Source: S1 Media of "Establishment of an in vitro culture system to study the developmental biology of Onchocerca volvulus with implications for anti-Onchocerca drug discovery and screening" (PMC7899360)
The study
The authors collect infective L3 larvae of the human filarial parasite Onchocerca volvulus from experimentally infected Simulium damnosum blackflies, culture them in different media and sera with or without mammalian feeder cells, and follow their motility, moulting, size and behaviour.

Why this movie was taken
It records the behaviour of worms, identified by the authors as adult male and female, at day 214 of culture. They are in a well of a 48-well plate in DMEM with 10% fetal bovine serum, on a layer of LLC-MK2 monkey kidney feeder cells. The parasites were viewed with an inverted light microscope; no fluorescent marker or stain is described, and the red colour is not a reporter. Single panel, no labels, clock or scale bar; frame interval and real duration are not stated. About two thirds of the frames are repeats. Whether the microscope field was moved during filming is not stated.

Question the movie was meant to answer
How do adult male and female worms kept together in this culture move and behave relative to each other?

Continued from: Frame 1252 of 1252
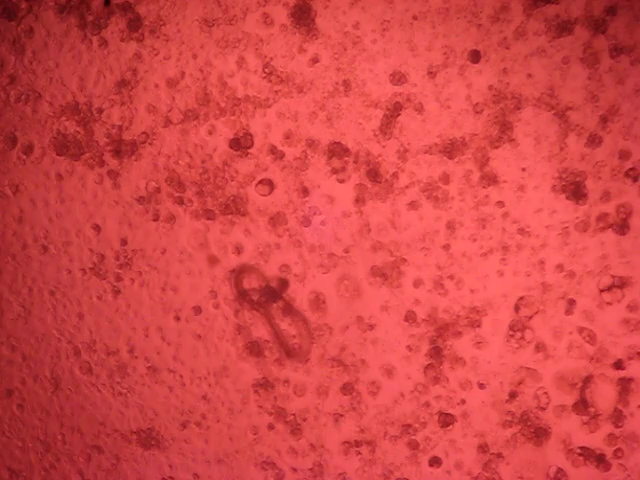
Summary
The parasites move by bending a pressurised, cuticle-bound body with longitudinal muscle: one side shortens while the other yields, and neighbouring regions can act separately. No clock is available, so times are frame numbers. A compact tangle (frame 1) partly opened by frame 31 into a stout, sinuous body with a narrow link leading to a bundle that never fully unwound. A slender strand with its own tip swung out of that bundle (frames 70–112 and 250–304). The stout worm meanwhile reached, closed into loops and figures-of-eight (frames 271–466), wound a persistent coil (559–646), balled into a knot, sprang open (by 805), turned end for end (by 964), pivoted around a U-bend (by 1123) and finished folded onto the tangle (1252). Feeder-cell landmarks show that much apparent drift was shared with the view, but several displacements were the parasites' own. They stayed vigorous throughout. The neuromuscular control behind this is inferred.

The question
The movie answers much of the question. Three ends are visible at once at several moments (frames 289–304, 523–550, 673–691, 796–805 and 1180–1222), so at least two worms are very probably present: a stout one, and a slimmer one wound around the region where the stout one narrows. Their free parts move independently, but they stay entwined through reaching, coiling, balling and sudden release, and never part. The slim worm also touches the stout one near its blunt end (frames 595–613), and the stout worm brings its blunt end back to the tangle (304 and 1192). The study's second movie (day 228, two males attached to a female, by the authors' account) looks similar: a stout body narrows into a tangle from which slimmer free ends radiate. A male wound around a female would therefore fit, but sex cannot be read here and no copulatory attachment is resolved, so mating is not demonstrated.

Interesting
First, the slim worm stays at one site, near the narrow end of the stout one. It could be holding position there to mate, or simply be knotted. The link itself is probably the stout worm's tapered part (smooth narrowing in frames 343–370 and 1192–1216), although an abrupt step at frame 964 leaves a constriction or a join possible. Confidence is high for persistent entanglement, moderate for the link, low for its purpose. Focus stacks with staining of vulva and spicules would separate these.

Second, the stout worm is only about as wide as a rounded feeder cell, far slimmer than nodular adults, reported as 130–210 µm wide [PMC6353222]. In another culture system, worms reached only about 0.9–3.3 mm by day 104 [PMC6353222]. They might be young adults, or growth may be limited by missing host factors. Confidence is moderate, because there is no scale bar. Calibrated measurements and gonad staining would test maturity.

Third, the pair holds tight coils, then releases them quickly (before frame 805). This could reflect sustained cholinergic tone followed by inhibition and cuticle recoil, or a stress response to light or handling. Confidence is high for the pattern, low for the cause. Timed recording under varied illumination, with cholinergic and GABAergic drugs, would test it.

